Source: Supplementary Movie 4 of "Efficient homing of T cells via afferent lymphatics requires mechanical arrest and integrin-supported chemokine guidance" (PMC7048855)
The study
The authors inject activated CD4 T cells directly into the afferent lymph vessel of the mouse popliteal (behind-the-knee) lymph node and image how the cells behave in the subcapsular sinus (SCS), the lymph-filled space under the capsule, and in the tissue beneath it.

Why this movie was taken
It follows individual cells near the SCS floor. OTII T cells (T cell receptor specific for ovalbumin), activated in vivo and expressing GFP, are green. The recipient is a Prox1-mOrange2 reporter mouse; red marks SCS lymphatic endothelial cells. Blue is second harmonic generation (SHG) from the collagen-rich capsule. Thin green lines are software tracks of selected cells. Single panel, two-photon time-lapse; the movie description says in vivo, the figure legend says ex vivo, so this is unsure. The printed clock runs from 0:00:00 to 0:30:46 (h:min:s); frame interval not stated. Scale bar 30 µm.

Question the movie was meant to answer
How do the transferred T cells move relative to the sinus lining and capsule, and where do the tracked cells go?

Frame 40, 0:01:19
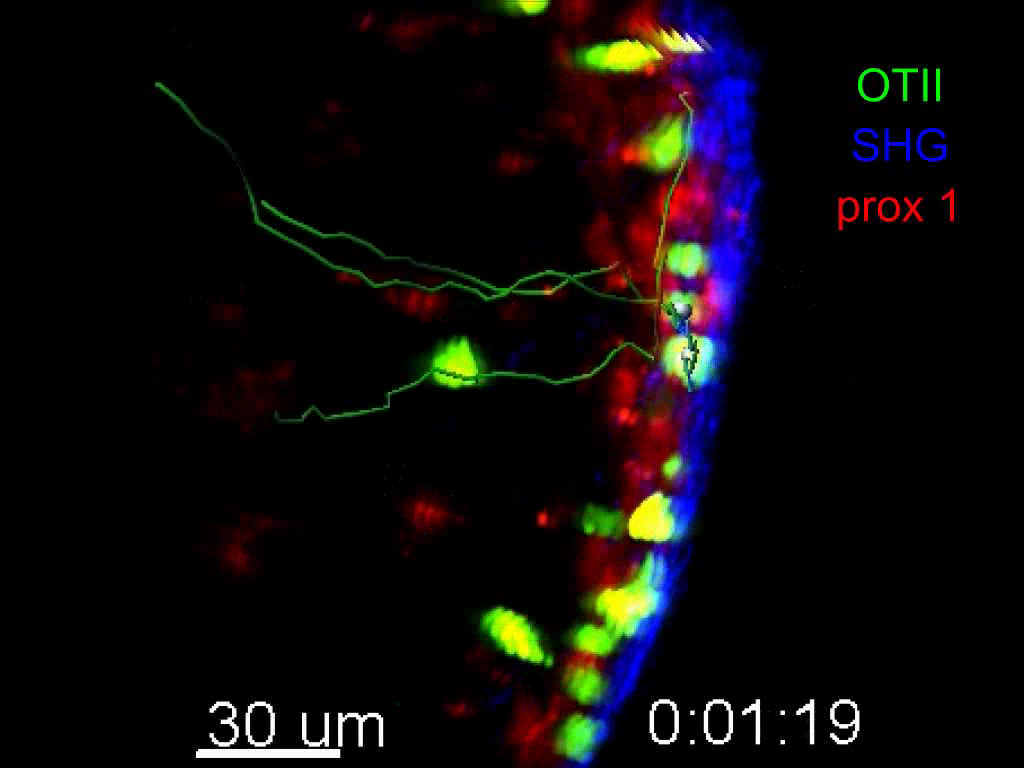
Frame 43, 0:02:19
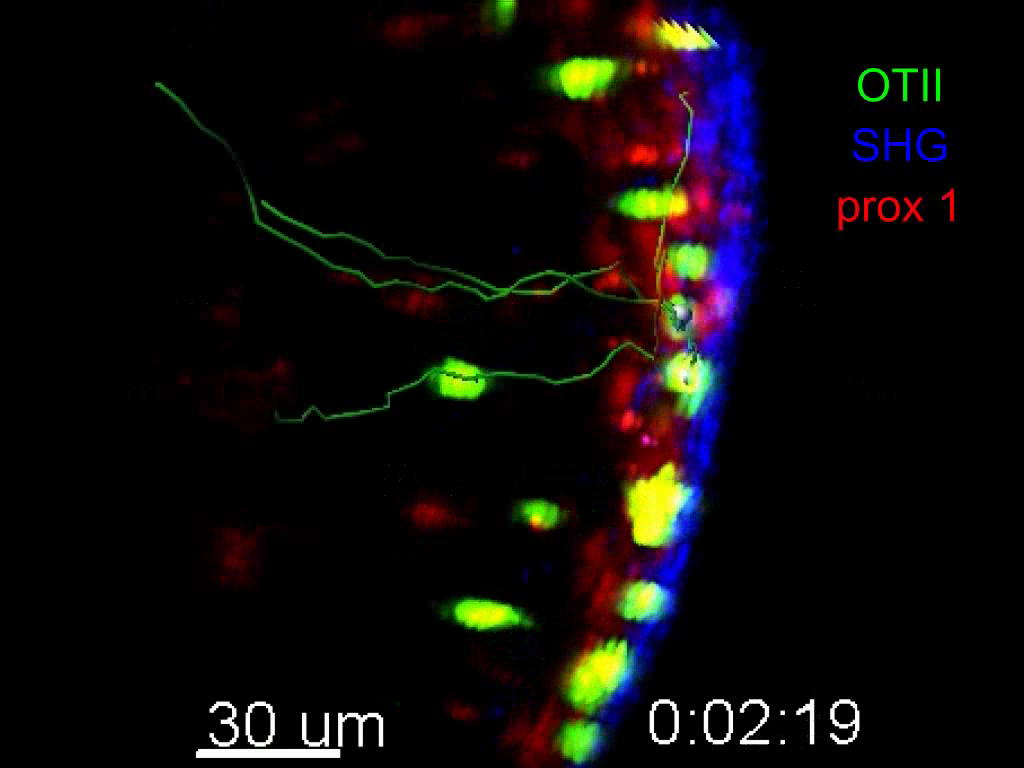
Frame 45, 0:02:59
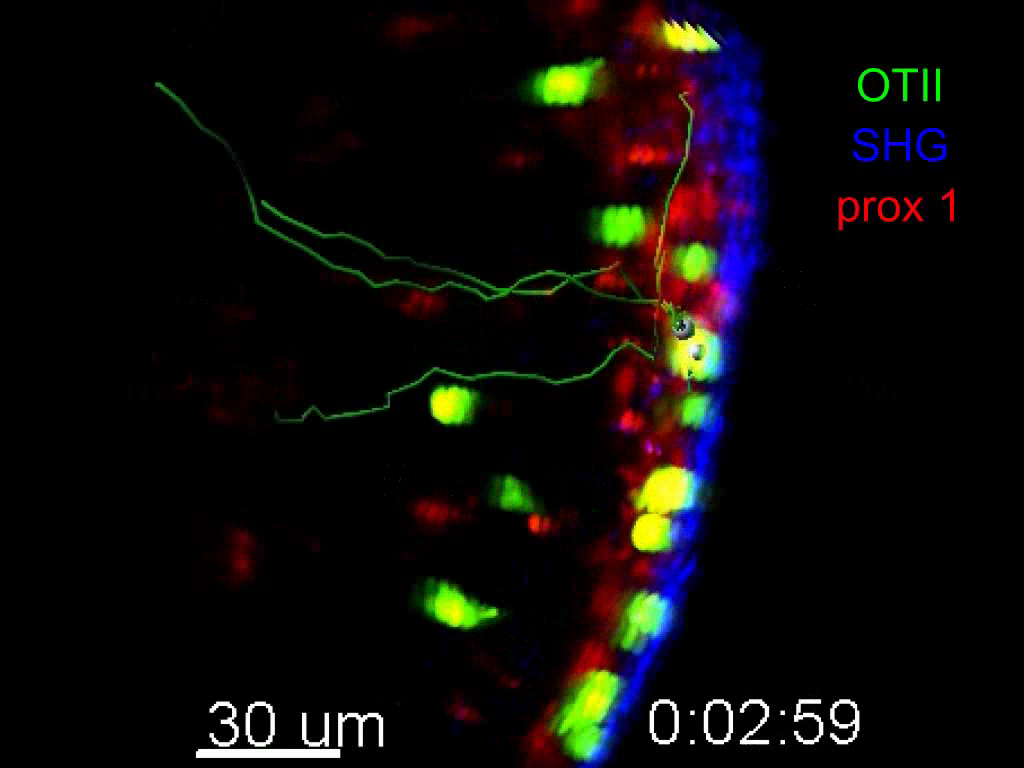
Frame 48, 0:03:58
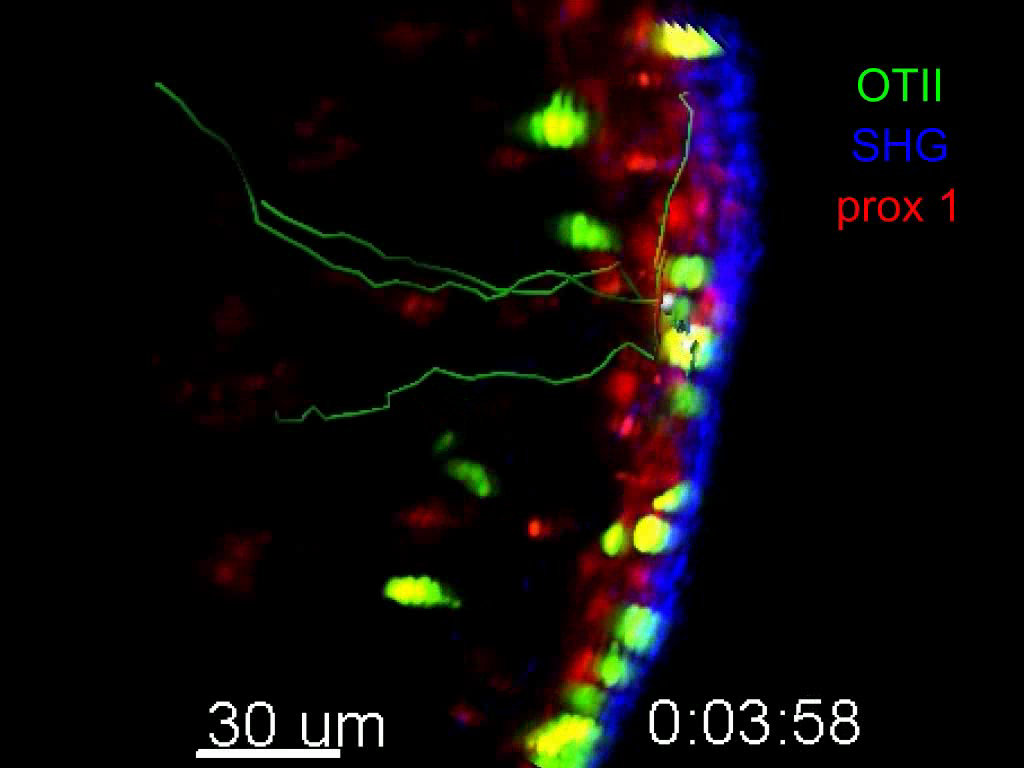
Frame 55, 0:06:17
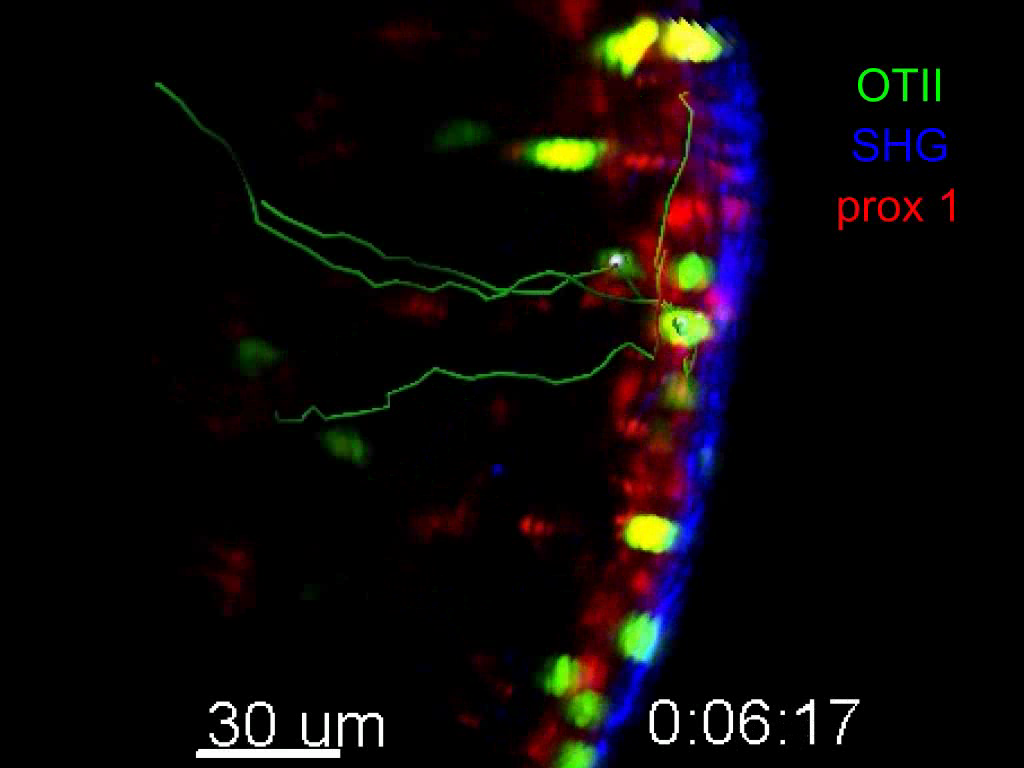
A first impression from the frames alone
At least four crossings flank one stationary T cell over about 20 minutes. Seen: the upper unmarked cell crawls along the lining toward the parked cell and turns through the floor roughly 10 µm short of it (0:02:19-0:03:58). The first and second tracked cells leave just past it (about 0:05 and 0:07:37). The third crawls down the same upper lane, stalls above it, slides past it and leaves on its far side (0:22:30). The notes compared only the three tracked exits. Adding the untracked upper crossing makes this a hotspot 15-20 µm wide rather than one hole, with the parked cell inside it. Inference: the parked cell may plug or mark a permissive patch, hold open a junction, or act as an obstacle that makes crawling cells turn inward. Alternatively, one endothelial or chemokine niche both retains that cell and lets others through. Preformed pores used by dendritic cells are known from other work, but a stationary T cell flanking repeated T cell exits is not explained by the background.

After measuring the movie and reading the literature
Three T cells leave at nearly one place
In one movie, three of the seven clearest T cell crossings out of the lymph-node sinus happen within about 5 µm of each other beside a stationary T cell and a fourth about 15 µm away, but this is not clearly beyond chance and no role of the stationary cell can be tested.

What cannot be tested comes first. This movie is a projection, so depth is hidden. The stationary T cell is present in every frame, so there is no before and after. No other movie opened shows the arrangement. The clustering test that could be run did not clearly beat chance.

Activated T cells held in the subcapsular sinus must get through its floor. The first reader proposed that four crossings flank one stationary cell, which might mark or plug a permissive patch.

The crossings are real. An unmarked cell crawls down the lining and turns inward above the stationary cell. Two tracked cells, already beside it at the start, leave near frames 52 and 61. A third comes from above, slows, passes it and leaves near frame 104. The file then replays frames 102-129, so frame 132 is the same event. That makes 4 of the 7 clear crossings in the field; others occur elsewhere along the floor, with two uncertain ones besides.

The word "flank" fits only partly. The tissue slides about 22 µm down the image while the track lines stay fixed. Measured against the stationary cell in the same frames, the tracked exits lie level with it or slightly below (-0.4 to +7.5 µm), and only the unmarked cell is above it (-8 to -14 µm). Followed red landmarks put the three tracked exits within about 1 µm, other red estimates within 5 µm, but the blue capsule signal leaves almost 10 µm between them. I trust the red landmarks more, because the capsule fibres look alike along their length, but that is a judgement. The same uncertainty applies to how still the parked cell is: about 3 µm of creep by landmarks, more by cruder estimates.

With random placement, three exits within 4.2 µm has p = 0.08 to 0.18, and four in the observed window p = 0.09 to 0.25, in a field the authors chose.

The obstacle idea fits poorly, since one cell passed the parked cell and two came from beyond it. Priming by the parked cell is only proximity.

The paper already reports the main point: some cells cross at the same location, implying preformed structures, with this movie as Fig. 4e and pores in Fig. 4f-g. Earlier adherent cells marking sites is published for neutrophils on cultured endothelium. What remains is one site, a drift-corrected spacing, and an untested neighbour.

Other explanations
1. Chance, or separate sites overlapping in projection: about 20%. For: p values above, no depth. Against: followed red landmarks put the exits within about 1 µm.
2. Parked cell marks, primes or holds open the site: about 5%. For: it is there throughout, level with the exits to within about 0-7 µm. Against: no before/after, and other cells also rest on the floor, which was crowded at the start.
3. Obstacle that turns crawlers inward: about 4%. For: the upper cell turns about 10 µm before it and track 3 slows above it. Against: 1 of 4 fits at most; track 3 passes it before leaving, and tracks 1 and 2 came from the other side.
4. One niche 15-20 µm wide holding all four: about 6%. For: four crossings fall within about 15-20 µm. Against: p = 0.09-0.25, and crossings occur elsewhere.

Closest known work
Nearest opened: PMC7048855 (source): same movie and same shared-exit conclusion. Left as new: only the drift-corrected spacing and the unexplained neighbour cell and fourth crossing, n = 1 site.
PMC10407253 (passages): primary adherent neutrophils prime cultured HUVEC so that a second wave adheres more and lands nearer the first; diapedesis efficacy was unchanged. Same idea of an earlier cell marking a site; different cell, barrier and evidence.
PMC11294460 (passages): dendritic cells prefer multicellular junctions of lymphatic endothelium where CCL21 is released; different cell and vessel.
Not opened beyond search abstract: PMC9715433 (T and B cell hot spots in popliteal-node high endothelial venules); PMC8437435 and PMC9827561 (endothelial hotspots).

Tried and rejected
Tissue drift: phase correlation and short-step block matching disagree with followed landmarks; all are now reported side by side. My earlier "three exits within 2 µm, one side" was rejected after re-reading the parked position. Extra crossings from the file's end are a replay. A proximity test against all parked cells was not pursued: ±15 µm around three residents covers most of the roughly 140 µm floor (inference). One script failed on a missing library.

